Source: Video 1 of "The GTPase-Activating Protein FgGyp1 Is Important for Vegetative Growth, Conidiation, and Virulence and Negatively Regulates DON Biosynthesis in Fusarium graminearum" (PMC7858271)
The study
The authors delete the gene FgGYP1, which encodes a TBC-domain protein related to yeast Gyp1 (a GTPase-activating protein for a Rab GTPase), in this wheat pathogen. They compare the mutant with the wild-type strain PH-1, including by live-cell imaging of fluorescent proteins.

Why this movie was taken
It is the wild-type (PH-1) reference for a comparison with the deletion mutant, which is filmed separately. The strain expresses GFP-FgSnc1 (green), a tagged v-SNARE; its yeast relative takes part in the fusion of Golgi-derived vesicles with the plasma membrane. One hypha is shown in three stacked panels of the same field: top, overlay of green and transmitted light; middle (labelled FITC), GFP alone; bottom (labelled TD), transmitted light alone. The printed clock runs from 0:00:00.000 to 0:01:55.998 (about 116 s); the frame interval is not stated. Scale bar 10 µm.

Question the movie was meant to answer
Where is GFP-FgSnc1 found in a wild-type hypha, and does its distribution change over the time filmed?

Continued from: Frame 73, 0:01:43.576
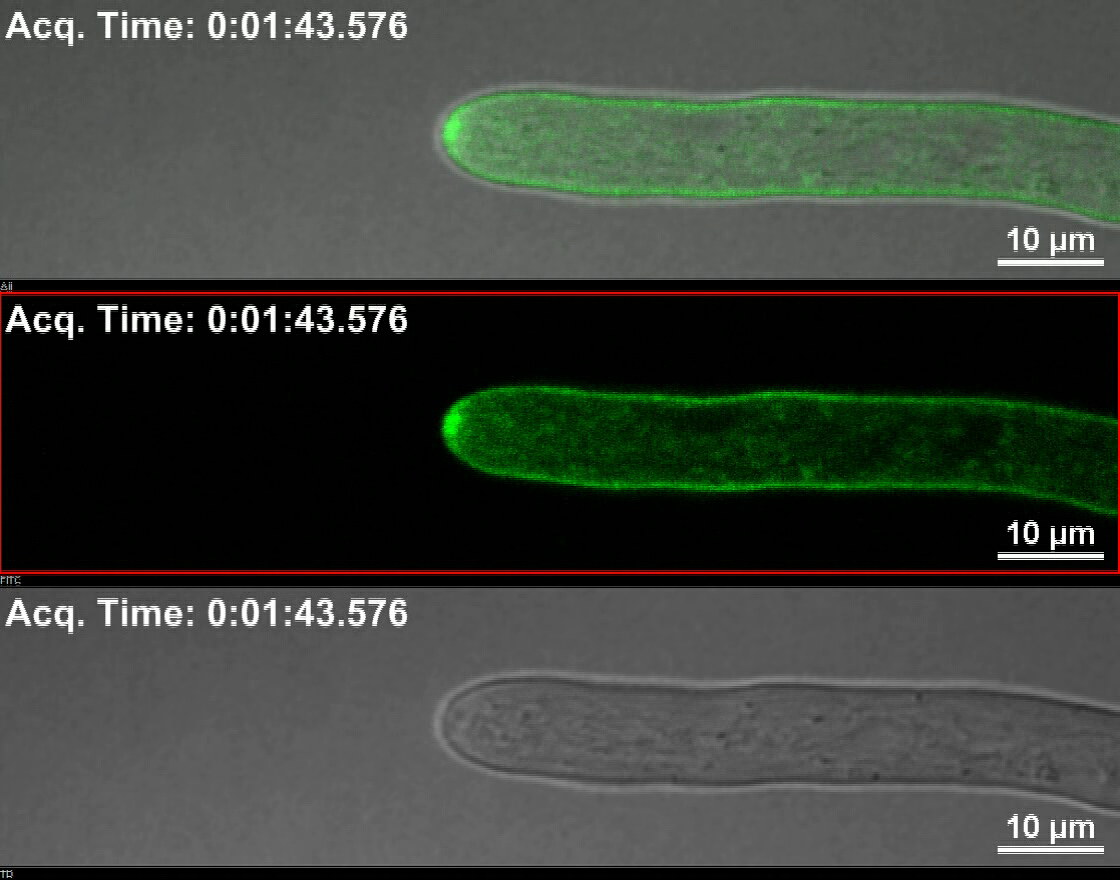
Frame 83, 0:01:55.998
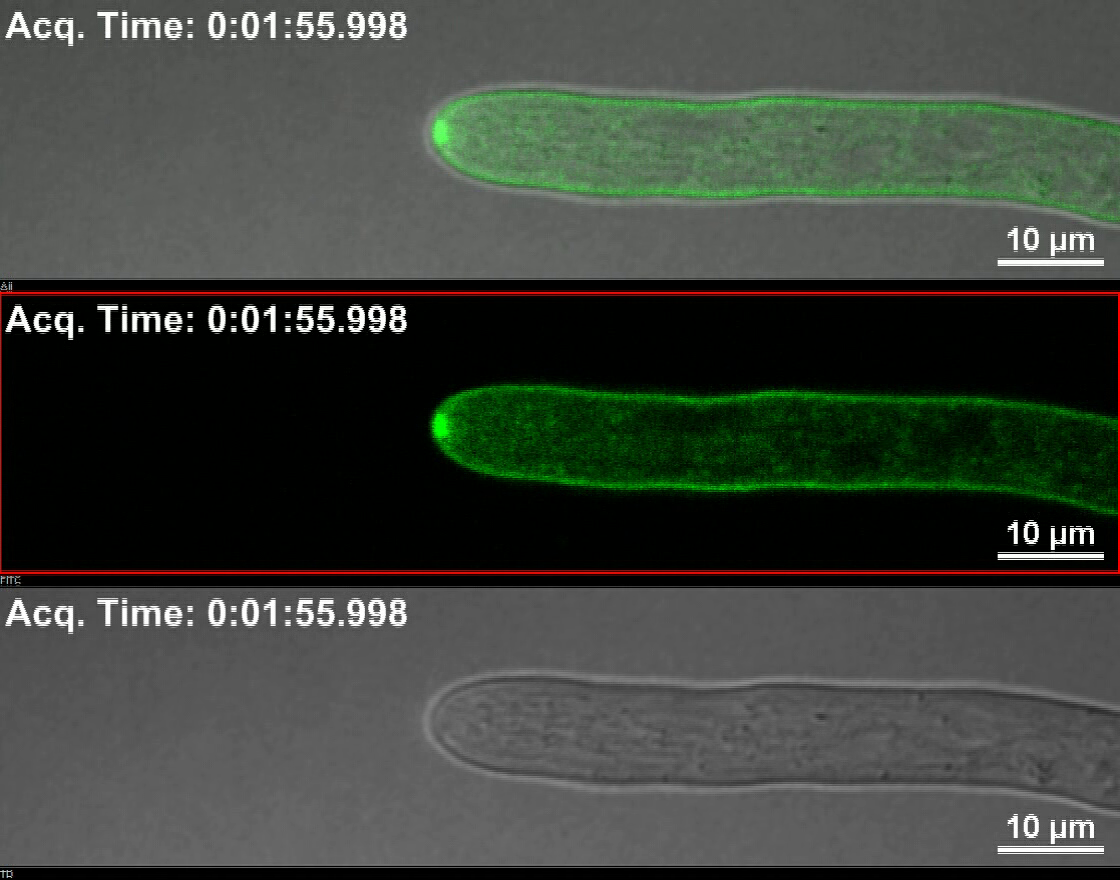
The hypha ends the recording still in steady tip growth, now along a slightly turned axis. The apex gains another 1.0 µm in 12.4 s, about 5 µm/min, making 8.8 µm over the whole movie. FgSnc1 gathers from the oblique cap into a compact, bright apical spot, most clearly in the last exposure, so vesicles have probably re-clustered at the Spitzenkörper, though focus may add to the brightness. The pool is centred on the apex again, but the apex has moved with it: since about 1:15 the tip has drifted 0.6–0.7 µm toward the flank where the pool lay, a turn of roughly 10°. Gentle steering is therefore the better reading, although the movie does not show that the pool caused it.

Farther back, the smooth regions excluding FgSnc1 move another 0.5–2 µm tipward, close to the tip's own advance, so the cell still carries these probable nuclei or vacuoles forward. Puncta still rearrange around them.

Over 116 s, wild-type FgSnc1 therefore keeps one distribution, a dominant apical pool, a lateral membrane lining and weaker mobile internal compartments, while the apical pool repeatedly tightens and spreads. Recycling would help sustain this pattern, but the movie does not show it directly.

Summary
A fungal hypha grows by adding membrane and wall at its apex, supplied by secretory vesicles that, in other fungi, gather at a Spitzenkörper. FgSnc1, a vesicle SNARE, is expected to pass from these vesicles into the plasma membrane and then be recycled. This wild-type hypha grew throughout: its apex advanced 8.8 µm in 116 s, about 4.5 µm/min, while the older side walls stayed in place. From about 1:15 the growth axis turned gently, by roughly 10°.

FgSnc1 kept its main concentration at the apex, lined the lateral membrane and marked weaker, rearranging internal puncta. The apical pool was compact at 0:00, broader around 0:12, rounder near 0:45, crescent-like at 1:02, tight at 1:11, wider again by 1:27, oblique near 1:43 and compact and bright at 1:56. Vesicle arrival, fusion and retrieval probably varied around a balance, though focus may contribute. Regions excluding FgSnc1, probably nuclei or vacuoles, were present from 0:00 and moved tipward throughout. Two stayed about 42 and 50 µm behind the apex, keeping pace with growth, while a third ran ahead between about 0:42 and 1:02 at up to 27 µm/min. It passed its neighbours, so a motor probably pulled it; bulk flow would have moved them too.

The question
In this wild-type hypha, FgSnc1 is found mainly at the growing apex, in a pattern suiting a Spitzenkörper plus apical membrane, and also along the lateral plasma membrane and in cytoplasmic puncta. An independent study of this strain background likewise reports GFP-FgSnc1 at the plasma membrane and Spitzenkörper (PMC8776137). The overall distribution does not change over 116 s, because the apical pool travels with the tip; only its shape, brightness and small sideways position fluctuate. Lateral and cytoplasmic signals fade together by about a fifth to a quarter, probably from bleaching. The movie answers the question clearly at this level: 0:00, 0:28, 1:02, 1:27 and 1:56 all show the same three pools. It answers only partly at the molecular level, since vesicles, fusion events and recycling are not resolved and no marker identifies the compartments. It shows only one hypha. The lateral lining is about three times as bright as the cytoplasm here, whereas it does not stand out from the cytoplasm in the companion movie of the deletion mutant, so this pool is the most useful reference.

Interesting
First, the apical FgSnc1 pool tightens and spreads while growth stays nearly steady, and its size shows no clear relation to extension between exposures. In Botrytis, hyphae with rounder vesicle pools grow faster, and those with a Spitzenkörper pulse about every 46 s (PMC12704382). Within this hypha, vesicle storage may buffer extension against uneven supply. I am moderately sure of the shape changes but unsure of the cause. Fast z-stacks with FM4-64 and an exocyst marker, plus FRAP, would separate turnover from focus.

Second, the pool sits 0.3–0.5 µm off the dome's midline around 1:15–1:19 and again at 1:39–1:52, always toward one flank, and from 1:15 the apex drifts 0.6–0.7 µm that way. This suits steering by biased vesicle delivery. I am sure of the drift, not of its cause, because a similar brief offset at the start brought no turn. Longer, faster tracking could test whether pool displacement precedes turning.

Third, FgSnc1 persists along non-expanding lateral membrane tens of micrometres back. In Aspergillus nidulans the related SynA is largely confined to the apical dome by a subapical endocytic collar (PMC5880334). Here the lining is somewhat weaker 4–8 µm behind the apex than 25–30 µm back, which could reflect local retrieval or the angle of the membrane. Retrieval may be incomplete, or delivery may occur along the flanks. The persistence is clear, its origin is not. Photobleaching a flank, or photoconverting apical FgSnc1, with and without endocytosis inhibition, could distinguish them.

